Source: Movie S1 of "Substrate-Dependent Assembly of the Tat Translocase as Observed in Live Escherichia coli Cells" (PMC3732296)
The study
The Tat pathway carries folded proteins across the bacterial plasma membrane using the membrane proteins TatA, TatB and TatC. The authors express fluorescently tagged versions of each one, in addition to the cell's own untagged Tat proteins, and examine where they are in living cells under different conditions.

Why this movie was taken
Still images show only one moment, so the authors filmed TatA-GFP over time. The cells are E. coli BL21(DE3), with TatA-GFP made from an arabinose-induced plasmid (pPR1). The text cites the movie when discussing cells that also make the Tat substrate TorA-mCherry, but the caption does not mention it, so its presence is uncertain. Only GFP is shown, by TIRF with 488 nm excitation and a 100x objective. The frames appear in inverted grey, with darker meaning more signal. It is a single panel; the caption says two cells, left and right. The stated rate is 5 frames per second, described as real time; there are 70 frames. No clock or scale bar is visible.

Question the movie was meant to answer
How is TatA-GFP distributed in living cells, and does that distribution change over seconds?

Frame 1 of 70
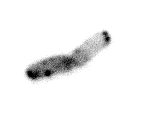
These two E. coli cells, lying end to end and perhaps sisters from a recent division, hold TatA-GFP in two forms: a diffuse pool and compact clusters. The Tat pathway exports proteins already folded in the cytoplasm. In the standard model from other work, TatB and TatC recognise the substrate's twin-arginine signal peptide, then the proton motive force drives many small TatA subunits to gather there and let the folded cargo through, after which TatA disperses. TatA should therefore exist both as a mobile membrane reserve and as transient assemblies.

The left cell shows intense foci at its outer pole and along its side, over a grainy signal filling the rest of its footprint, with a broader, looser enrichment near the junction. The right cell has a weaker diffuse pool, fading away from the junction, yet carries two distinct foci at its far pole. Uneven plasmid expression could explain the difference, though TIRF would also dim membrane lifted off the glass.

One frame cannot say whether the foci are working translocons, resting TatA stores or aggregates of surplus tagged protein; substrate is not visible. The movie tests whether they move, dissolve or exchange with the diffuse pool within seconds.

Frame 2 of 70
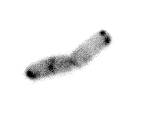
At least some TatA-GFP clusters are mobile on a sub-second scale. In the left cell, the focus along the side seems to have travelled about a third of the cell width toward the midline in roughly 0.2 s, while the cell outline and the intense outer-pole focus stayed put, so the cell itself did not shift. Its signal is now smeared in a band across the cell, as expected if the cluster moved during the exposure. That speed suits free diffusion of a membrane assembly around the cylinder and needs no motor, although one cluster dispersing as another formed, or a loose cytoplasmic aggregate, would look similar.

In the right cell, the two far-pole foci have moved apart, to nearly twice their earlier spacing, but remain polar, so they are probably separate bodies confined there. The left cell's diffuse pool falls by about a sixth and the looser enrichment near the junction shrinks, while the right cell's pool rises by about a quarter. Bleaching would dim both cells and TatA could hardly change cells in 0.2 s, so a slight tilt or uneven illumination probably explains much of this opposite change.

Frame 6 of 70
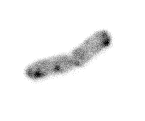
TatA-GFP clusters wander in both cells, and their motion reverses, as diffusion predicts and steady motor transport does not. In the left cell, the mid-cell cluster first carries on across to the flank opposite its starting side, then turns back and covers about half the cell width toward that starting side within 0.6 s. It blurred on the way and became compact again, so it probably moved during that exposure and survived rather than dissolving.

The outer-pole signal is mobile too: the tip focus fades, and the main focus then lies inward along the side, leaving weaker signal at the tip. The cluster may have slid there, so its earlier stillness need not mean anchoring, or a second body may have appeared, since identity was lost in the faded frame.

In the right cell, the two polar foci blended into a faint arc before one strong focus reappeared. They may have merged, or one may have dispersed or moved out of the TIRF field. The right cell's diffuse pool stayed up meanwhile, so neither bleaching nor dimming of the whole cell explains the dip. The looser patches near the junction also shift, perhaps as smaller assemblies or local crowding. Nothing here distinguishes active translocons from mobile TatA aggregates.

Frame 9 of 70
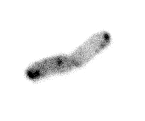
TatA-GFP clusters keep wandering, and both polar groups fade and recover within fractions of a second. In the left cell, the mid-cell cluster reaches the opposite flank in about 0.2 s, slides about a third of a cell width along it away from the junction, then drifts slightly inward. The outer-pole cluster fades to a loose patch over 0.4 s, then returns as an intense, two-lobed mass in the next 0.2 s. TatA could be dispersing and reassembling, but clusters circling the curved pole out of and back into the thin TIRF layer seems simpler.

In the right cell, two polar foci are distinct again before the lower one weakens and smears along the side, so lasting merger now looks unlikely.

The left cell's diffuse signal rises as the right cell's falls, each by about a third, too fast for new synthesis and probably reflecting cell tilt or uneven illumination. The same change could exaggerate the outer-pole recovery. Because the two pools looked similar just before, uneven plasmid expression is now a weaker explanation for their initial difference.

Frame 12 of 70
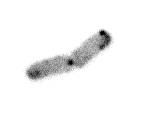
The mid-cell TatA-GFP cluster in the left cell now travels mainly along the cell, covering about two-thirds of a cell width toward the junction in 0.6 s. This continues a ragged lengthwise drift seen since the first frame, more than a cell width in 2.2 s with back-steps. Its steps shorten and it becomes more compact on arrival. A net run like this is still compatible with diffusion; the slowing could be chance or hindrance at the constriction. It remains beside the junction, so we cannot tell whether the two membranes are still continuous.

The right cell's pole holds more than the two bodies I described: three weak concentrations appear together, the upper one vanishes, then it returns strongly beside an arc around the tip. TatA could be reassembling there, but clusters moving around the cap remain likelier.

The left cell's polar mass fades to a loose patch. Its diffuse signal falls too as the right cell's recovers, supporting tilt or uneven illumination, but the still-intense mid-cell cluster suggests that the polar material also dispersed or left the TIRF layer.

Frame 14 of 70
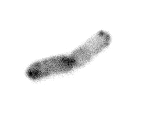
The mid-cell TatA-GFP cluster in the left cell stays beside the junction for another 0.2 s, then loosens within the next 0.2 s into a patch about half a cell width long. Hindrance at the constriction remains possible, but the spread signal now needs explaining. TatA may be leaving the assembly, or the cluster may have moved during the exposure, as when it blurred earlier and became compact again; only its return or absence can tell.

In the right cell, the polar foci and arc give way to one strong focus at the tip, then to weak patches around the cap. Meanwhile the left cell's polar material regains a compact focus.

The left cell's diffuse pool rises throughout as the right cell's falls, most strongly toward its far end. TatA would probably diffuse too slowly to cross between cells on that scale in 0.2 s, even through continuous membrane, so tilt or uneven illumination still fits better and may also contribute to the right pole's dimming.

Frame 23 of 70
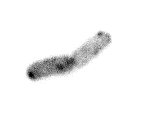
The TatA-GFP signal beside the junction recovers. The left cell's loose patch becomes an intense mass within 0.2 s and, by 0.4 s, a compact focus close against the junction with a weaker patch on the flank toward mid-cell. This favours movement blur over lasting dispersal, though rapid reassembly is possible. In the next 0.2 s the compact focus lies on that flank, over half a cell width away, leaving only loose signal beside the junction. Either it moved or one body dimmed as its neighbour came into view; neither suggests stable trapping at the constriction.

By 1.4 s the left cell has a compact focus on the opposite flank plus a two-lobed mass near the junction, so it holds at least two bodies there. The second may have split off, assembled from TatA in the membrane, or come around from the side TIRF does not reach. By the end both are weaker, and the flank focus has drifted inward. No compact focus visibly crosses into the right cell, as a closed septum would predict, but the interval is short.

In the right cell, one polar focus keeps to the same shoulder for 1.8 s while the rest of the cap fades and a fainter patch appears along the side. Clusters may therefore differ in mobility, perhaps through size or local confinement.

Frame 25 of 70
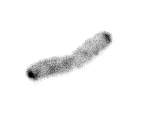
The right cell's long-settled TatA-GFP cluster leaves its shoulder of the pole. It stays compact and intensifies for 0.2 s, then within the next 0.2 s the shoulder empties and an intense arc appears around the tip. The cluster probably slid around the cap during that exposure, perhaps overlapping the fainter material already there, although one assembly dispersing as another formed would look similar. Its 1.8 s stay now looks more like a pause than lower mobility, which weakens my earlier inference that clusters differ.

In the left cell, both bodies near the junction loosen into broad patches, the flank one reaching back toward mid-cell, while the outer-pole cluster remains intense. The left cell's diffuse signal drops by about a quarter, but this time the right cell's hardly changes, so uneven illumination is not enough on its own; bleaching or a small change in that cell's height could contribute. Dimming of the whole cell cannot by itself explain why the junction clusters lost their compact shape; movement blur, departure from the TIRF layer or TatA dispersal remain possible.

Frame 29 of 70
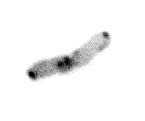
The left cell's two TatA-GFP bodies near the junction condense again, so their loosening was not lasting dispersal. A broad patch resolves into two weak concentrations by 0.4 s and two compact foci by 0.6 s. In the next 0.2 s these draw closer and intensify sharply, though two lobes remain, so fusion is not shown. The rest of the left cell shows no obvious matching loss, so clusters slowing down or rolling into the TIRF layer probably explain this better than recruitment from the diffuse pool, though rapid TatA assembly remains possible.

In the right cell, the polar arc becomes a compact focus on one side of the cap, which shifts to the other within 0.2 s, spreads and partly recovers, while a faint streak appears along the flank. A faint patch also develops just beyond the junction. It could be local TatA coming into view; no cluster is seen crossing, so it does not establish membrane continuity. The left outer-pole cluster stays put throughout, in another pause or local confinement.

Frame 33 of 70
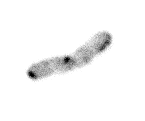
The left cell's two TatA-GFP bodies near the junction stay separate as they move to one flank, then within 0.2 s give way to one intense focus, which is smaller and less intense 0.2 s later. They may have fused or overlapped, or one may have left the TIRF layer. The lone focus lies closer to the junction-side body's position. Its later dimming comes as the left cell's diffuse pool falls by nearly a third and the right cell's rises by a similar fraction, so tilt or uneven illumination may account for it; it is evidence neither for nor against fusion.

In the right cell, the polar cluster creeps around the cap for 0.6 s, then smears along the flank within 0.2 s, perhaps overlapping the faint streak already there. The pole therefore does not hold it firmly, and a short one-way run still fits diffusion. The faint patch beyond the junction shifts deeper into this cell and fades, and another appears on the opposite flank; they may not be the same assembly.

The left outer-pole cluster remains in place, strengthening the case for local confinement without proving an anchor.

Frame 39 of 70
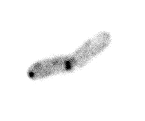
The left cell's TatA-GFP bodies near the junction now travel mostly around the cell and stay in a narrow zone beside the junction for 1.2 s. A second, weaker patch reappears within 0.2 s, so lasting fusion is unlikely. The pair fades into a band across the cell, sharpens, loosens, then becomes an intense two-lobed mass. That suggests local confinement, perhaps by the curved new pole or constriction, though such a short stay could be chance. Recovery again fits motion blur or passage through the TIRF layer better than lasting dispersal.

In the right cell, the flank smear resolves into two small foci by 0.4 s, then only faint, shifting patches remain, and by the end no compact focus is visible. Its diffuse pool does not rise to match, so clusters leaving the TIRF layer seem likelier than wholesale dissolution, although dispersal, bleaching and tilt remain possible. No cluster visibly crosses the junction.

The left outer-pole cluster broadens briefly but keeps its place, further supporting confinement there.

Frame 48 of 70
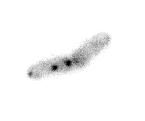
The left cell's TatA-GFP clusters now behave differently within one continuous cell. Near the junction, the two-lobed mass becomes one focus with a loose halo within 0.4 s; the halo fades by 1.2 s, while the focus barely moves for the remaining 1.4 s, extending its apparent confinement.

A second compact focus then appears in 0.2 s, nearly a cell width toward mid-cell. The junction focus does not weaken, so splitting is unlikely. A weak patch was already there, so TatA may have condensed locally, but a body rolling in from the unseen side or slowing after blurred motion seems likelier. It could be the former partner, though identity was lost.

The outer-pole cluster weakens in place, briefly recovers, then becomes faint. Bleaching alone would not give that recovery; partial dispersal, movement out of the TIRF layer or tilt of that end could contribute. The right cell still lacks a compact focus and shows only loose enrichment beside the junction, which fluctuates and does not demonstrate crossing.

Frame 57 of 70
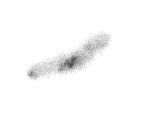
The left cell's two TatA-GFP clusters near the junction stay separate through another approach. They first drift slightly apart, close to little over half a cell width by 0.8 s, then regain their original spacing over the next 0.4 s, consistent with independent diffusion and no stable fusion. The junction-side cluster remains confined for 1.6 s. Its partner then vanishes within 0.2 s, leaving only a small patch like a faint one already seen between the two.

In the right cell, a faint patch beyond the junction gives way to a compact flank focus by 1.4 s. A cluster probably slowed or returned to the TIRF layer, though local assembly is possible. The patch was present while both left clusters were still intense, so transfer across the junction is not indicated.

By 1.8 s every compact focus is gone, leaving a broad patch straddling the junction and a loose outer-pole signal that had briefly recovered. The left cell's diffuse pool falls by about a third in that last step while the right cell's rises slightly, so tilt, a height change or movement blur may contribute. Coordinated TatA disassembly is possible, since collapsing the proton motive force dissolves TatA foci in other E. coli strains (PMC5601993), but is unsupported unless the foci stay absent.

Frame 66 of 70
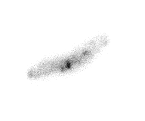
The left cell's main TatA-GFP cluster returns beside the junction within 0.2 s, with a weaker lobe on one flank, and is intense by 0.4 s. Lasting coordinated disassembly, for instance from a collapsed proton motive force, is therefore unlikely; a brief focus or height change, or movement blur, explains the loss better, though rapid reassembly remains possible.

At 0.4 s a weaker focus lies at or just past the septum, where loose right-cell signal gathered earlier, so it probably belongs to the right cell. It vanishes within 0.2 s. The main cluster barely moves for 1.4 s, again suggesting local confinement. It shrinks, loosens beside a faint mid-cell-side lobe, then partly sharpens. Some TatA may be leaving it, but bleaching or a slow roll out of the TIRF layer could also weaken it.

The outer-pole focus lasts about 0.8 s, then blends into the diffuse pool. That end of the cell stays well lit as the focus goes, so tilt alone is a poor explanation; TatA may have dispersed locally or the cluster moved around the cap. The right cell also shows a small flank focus at 1.0 s, which is lost by the next frame, and a weak patch on the opposite flank at the end. No cluster is seen crossing, though a brief crossing at the septum could be missed.

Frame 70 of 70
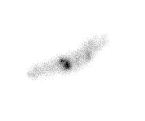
The left cell's main TatA-GFP cluster outlasts its apparent decline, so the weakening I noted was not lasting loss of TatA. It stays beside the junction, elongates by 0.4 s and loosens at 0.6 s as a faint arm appears toward the opposite flank. Within another 0.2 s both sharpen into an intense two-lobed mass. A second cluster probably came around the membrane or slowed there, though splitting or rapid assembly is possible. The left cell's diffuse pool pales meanwhile, but TatA from its far end probably could not diffuse that far so quickly, so recruitment could be local at most.

In the right cell, loose patches form near the junction and then deeper, with no compact focus or visible crossing.

Over 14 s, TatA-GFP is thus a diffuse pool plus clusters that rearrange within fractions of a second, with lasting presence beside the junction. Whether any cluster is exporting protein remains unknown, because neither substrate nor transport is visible.

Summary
In the standard Tat model from other work, TatB and TatC bind a folded substrate's signal peptide, and the proton motive force drives TatA to assemble there transiently. In these two E. coli cells, TatA-GFP forms a diffuse pool plus a few clusters. At 0 s, clusters occupy both outer poles and the left cell's side. The side cluster moves within 0.2 s, reaches the opposite flank by 0.4 s, reverses by 1.0 s and lies beside the junction by 2.2 s. Polar clusters fade, recover and probably slide around the caps. The right pole's cluster spreads along the flank by 6.4 s, and no compact focus remains there at 7.6 s. From about 6.6 s a cluster keeps within roughly a third of a cell width beside the junction, and a second, separate one is clear at 9.4 s. Every compact focus is gone at 11.2 s, but one returns within 0.2 s, so lasting disassembly is unlikely. At 13.8 s a two-lobed mass remains beside the junction, while both poles and the diffuse pools are faint; total signal has fallen to about a third, probably partly through bleaching. The motion is compatible with diffusion, free in the first seconds and confined later, and needs no motor.

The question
The movie answers this partly. It clearly shows that TatA-GFP is both diffuse and clustered (frame 1) and that its distribution changes within fractions of a second (frames 1–2) and over seconds (frames 12, 25, 48 and 70). Clusters are not restricted to the poles. The two cells' diffuse pools tend to change in opposite directions from frame to frame, probably through tilt or uneven illumination rather than TatA passing between cells. The movie does not separate cluster movement from disassembly and reassembly, because this see-saw, motion blur, the thin TIRF layer, focus changes and bleaching can mimic loss or recovery. With two cells, tagged protein made from a plasmid and no visible substrate, it cannot show whether this pattern is typical or whether any cluster is exporting protein.

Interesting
1. A cluster persists at the left cell's junction side from about 6.6 s, apart from moments when it blurs. Between 7.6 and 11.0 s it moves about a fifth as far per frame as the side cluster did in the first seconds, so it is confined; the cause is uncertain. Membrane curvature, division proteins or a larger assembly might explain it. Tracking many cells with membrane and FtsZ markers, with and without division inhibition, would test this.

2. Neighbouring clusters approach and part (frames 48–54) without lasting fusion. They may be discrete assemblies that resist merging, or bodies at different depths that only overlapped. Confidence is moderate. Faster three-dimensional tracking, plus photoactivation of one cluster, would reveal contact and TatA exchange. In other E. coli strains, chromosomal TatA-YFP is dispersed at rest, forms mobile spots when a substrate is overproduced and disperses again when the proton motive force is abolished (PMC5601993). Repeating those tests here, and in cells lacking TatB and TatC, would show whether these clusters depend on the Tat machinery or could be aggregates.

3. No cluster visibly crosses the junction in 14 s, although signal straddles it at 11.2 s. The septum may have closed, or crossing may be rare or missed; confidence in closure is low. Repeatedly bleaching TatA-GFP in one cell while watching the other would test membrane continuity, with a freely diffusing cytoplasmic protein testing cytoplasmic continuity.

